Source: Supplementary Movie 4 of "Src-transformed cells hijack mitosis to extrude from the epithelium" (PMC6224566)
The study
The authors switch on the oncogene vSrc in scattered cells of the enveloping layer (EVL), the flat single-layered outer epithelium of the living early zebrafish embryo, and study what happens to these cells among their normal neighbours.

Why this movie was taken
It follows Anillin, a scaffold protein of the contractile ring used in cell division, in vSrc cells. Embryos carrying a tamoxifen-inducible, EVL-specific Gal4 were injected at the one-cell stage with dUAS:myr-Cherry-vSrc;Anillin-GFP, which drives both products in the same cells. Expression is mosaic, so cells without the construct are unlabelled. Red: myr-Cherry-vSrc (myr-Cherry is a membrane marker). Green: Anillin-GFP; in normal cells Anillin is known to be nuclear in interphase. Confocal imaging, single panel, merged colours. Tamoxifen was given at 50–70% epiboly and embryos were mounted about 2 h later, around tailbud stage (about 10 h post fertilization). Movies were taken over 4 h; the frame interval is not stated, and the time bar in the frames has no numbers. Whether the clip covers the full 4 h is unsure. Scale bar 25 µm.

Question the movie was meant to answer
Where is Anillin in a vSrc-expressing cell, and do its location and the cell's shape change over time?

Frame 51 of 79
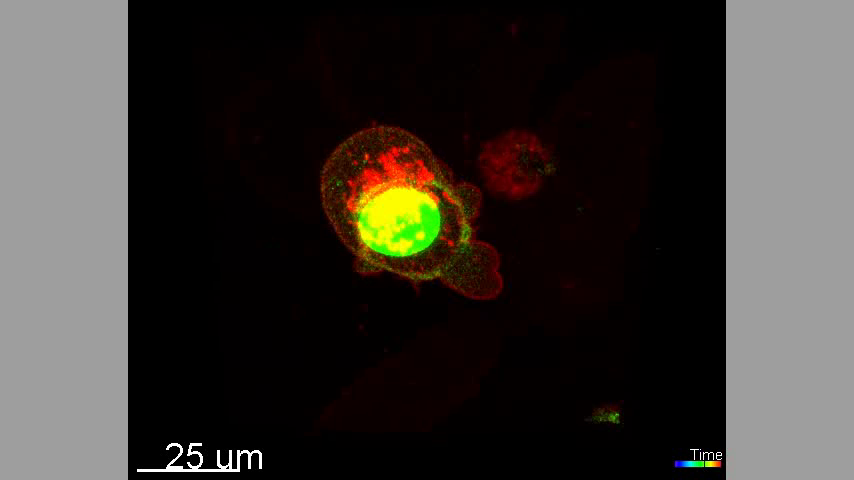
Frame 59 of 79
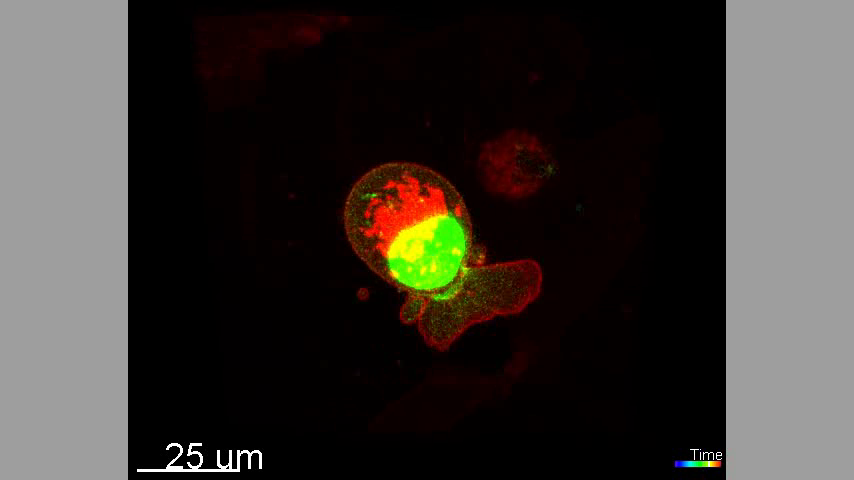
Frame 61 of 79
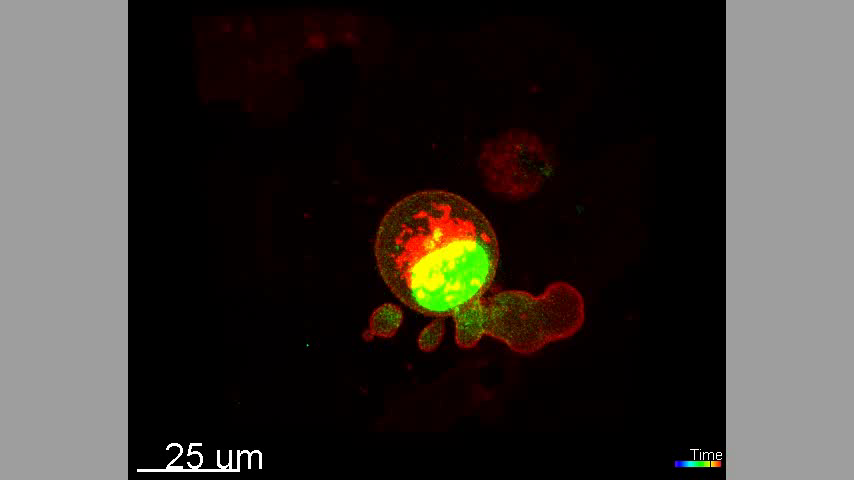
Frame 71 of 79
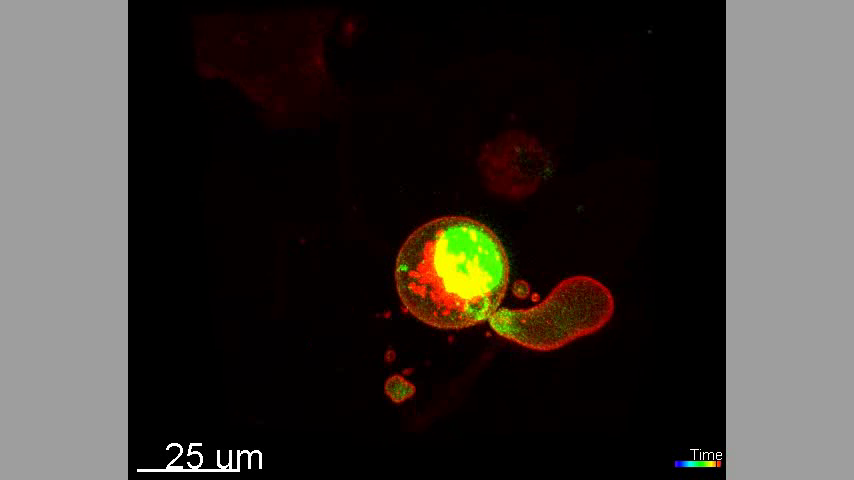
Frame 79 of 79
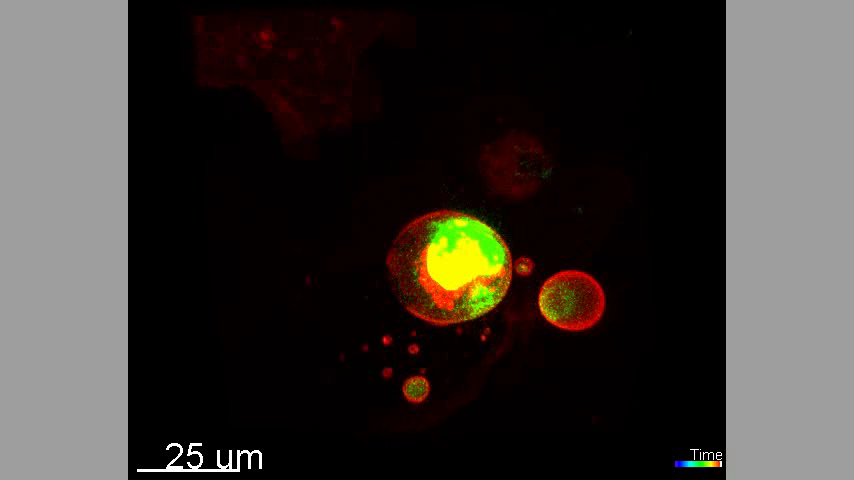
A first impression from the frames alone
A cell with an intact nucleus severs an anucleate lobe through an Anillin-lined neck. Seen: the Anillin ring closes to a neck by about frame 59. The neck thins to a thread by frame 76, and by frame 79 no link remains and the lobe is a sphere about 16 µm across. The nucleus never visibly empties of Anillin or divides. If both parts are spheres, the fragment holds roughly a sixth of the body's volume. Known: Anillin scaffolds cytokinetic rings and normally works at the cortex after nuclear envelope breakdown. Inference: vSrc may engage division machinery in interphase to cut off an attached part of the cell, so extrusion would partition the cell rather than expel it whole. Mechanical tearing or apoptotic fragmentation could look similar.

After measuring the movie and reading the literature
Cancer-gene cell pinches off a nucleus-free piece
In one filmed fish skin cell carrying the vSrc cancer gene, a ring of the cell-division protein Anillin closes and a nucleus-free piece comes away while the nucleus stays whole, which is what the source paper itself reports using this very cell.

What cannot be tested comes first. Nobody blocked Anillin or myosin after the neck formed, no caspase or abscission marker is in this cell, and only one Anillin-GFP vSrc cell is on film. The force that makes the final cut is therefore unknown.

What is seen is clear. In this one cell Anillin forms a ring by frames 31-53, which shrinks towards the side where a lobe is pushed out. The narrowest link falls from 20 µm at frame 59 to 4 µm at 76, 1.4 µm at 78 and nothing at 79. Closure is not smooth: it re-widens to about 13 µm at frame 66 and 11 µm at 72, and before frame 77 the value depends on threshold. No thread remains at high gain, though only one frame shows full separation. The released lobe is 16.6 µm across, about 15-22% of the total if both parts are spheres.

The nucleus does not divide. Its Anillin signal holds at 210-233, partly saturated, and its outline enlarges. Breakdown would have been noticed: in the one normal division on film, nuclear Anillin falls from 82 to 29 in one frame. Cytoplasmic Anillin does rise, so leakage is not excluded.

"Anillin-lined" needs narrowing. A ring is visible to about frame 60; later the neck is a diffuse Anillin-rich stalk, partly lit by nuclear glare.

Shedding occurs in 2 of 3 other vSrc movies, without Anillin-GFP (Movies 2 and 5). It is not seen in either rounding cell of Movie 8, nor in the normal division of Movie 3.

The explanation is the authors' own, and Fig. 2c shows this exact cell with side views. They report no full envelope breakdown, no spindle, the nucleus always kept by the larger apical part, and "premature and rewired cytokinesis" in early prophase. Dominant-negative Anillin raises failed extrusions. Apoptosis is opposed by caspase staining and XIAP. Two supports are weaker: the phospho-myosin image is faint at the ring, and cells overexpressing Anillin-GFP with cell-cycle regulators also extrude without vSrc.

The reader's "interphase" goes too far. Cell-cycle blocks reduce extrusion, so the paper places it at mitotic entry; the movie shows only an unbroken nucleus.

What is left is a neck curve, a fragment below the paper's one-third rule for "apicobasal", and a probable label slip in Fig. 2c. The event is real and already the headline of the source paper.

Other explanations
1. Lobe traction tears the last thread. As contributor to the final cut 35%, as whole story 8%. For: lobe changes shape, neck re-widens at 65-66 and 72, a tapering stalk is drawn out in 72-78, no ring resolved after about frame 60. Against: a ring precedes the neck and Anillin perturbation alters extrusion.
2. Apoptotic fragmentation or blebbing 5%. For: many vesicles shed, ragged body edge in 78-79, and apical parts later die. Against: population stains caspase-negative and XIAP has no effect; nucleus enlarges rather than fragments. No caspase readout in this cell.
3. Ordinary misplaced mitosis 1%. Against: no loss of nuclear Anillin where Movie 3 shows it; no spindle.
4. Projection artefact or hidden bridge 5%. For: separation seen in one frame only. Against: fragment rounds within one frame and is separate in xz at t=0.
5. Overexpressed Anillin-GFP contributes to ring or extrusion (10% as contributor). For: Supp Fig 7B shows cells without vSrc, with Anillin-GFP, Wee1 and CA-Cdc25, extruded "due to protein overexpression" and broken pieces are visible. Against: splitting or shedding without Anillin-GFP in Movies 2 and 5.

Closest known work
Nearest: PMC6224566 (opened, the source): same cell, same event, same explanation. It lacks only a neck-width curve and this fragment's size, and says early mitosis, not interphase. Nothing else is left as new.
PMC7366696 (opened by keyword): human erythroblast enucleation, actin-based separation of nucleated and anucleate parts; no Anillin ring or oncogene in the passages read, and it states enucleation and cytokinesis are not the same.
PMC11386954 (abstract only): C. elegans neurons cast off large vesicles (exophers); different cause.
PMC6424563 (abstract only): Anillin organises medial-apical actomyosin in Xenopus epithelium; no severing.
Premature contractile rings in Drosophila eggs are known here only through the source's Discussion.

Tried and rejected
First segmentation caught the grey margin (constant 3389 µm2). Erosion/watershed neck width jumped between 2 and 14 µm as debris merged; replaced by arc width, which still depends on threshold before frame 77. Left-cytoplasm values for frames 78-79 in a check are contaminated by the shifted circle and not used as evidence of death. Movie 8: no split in 0 of 2 cells. Could not be run: z-resolved check of a hidden tether, caspase state of this cell, acute inhibition of the neck. Literature searches for Anillin-ring severing with an intact nucleus returned only the source paper.

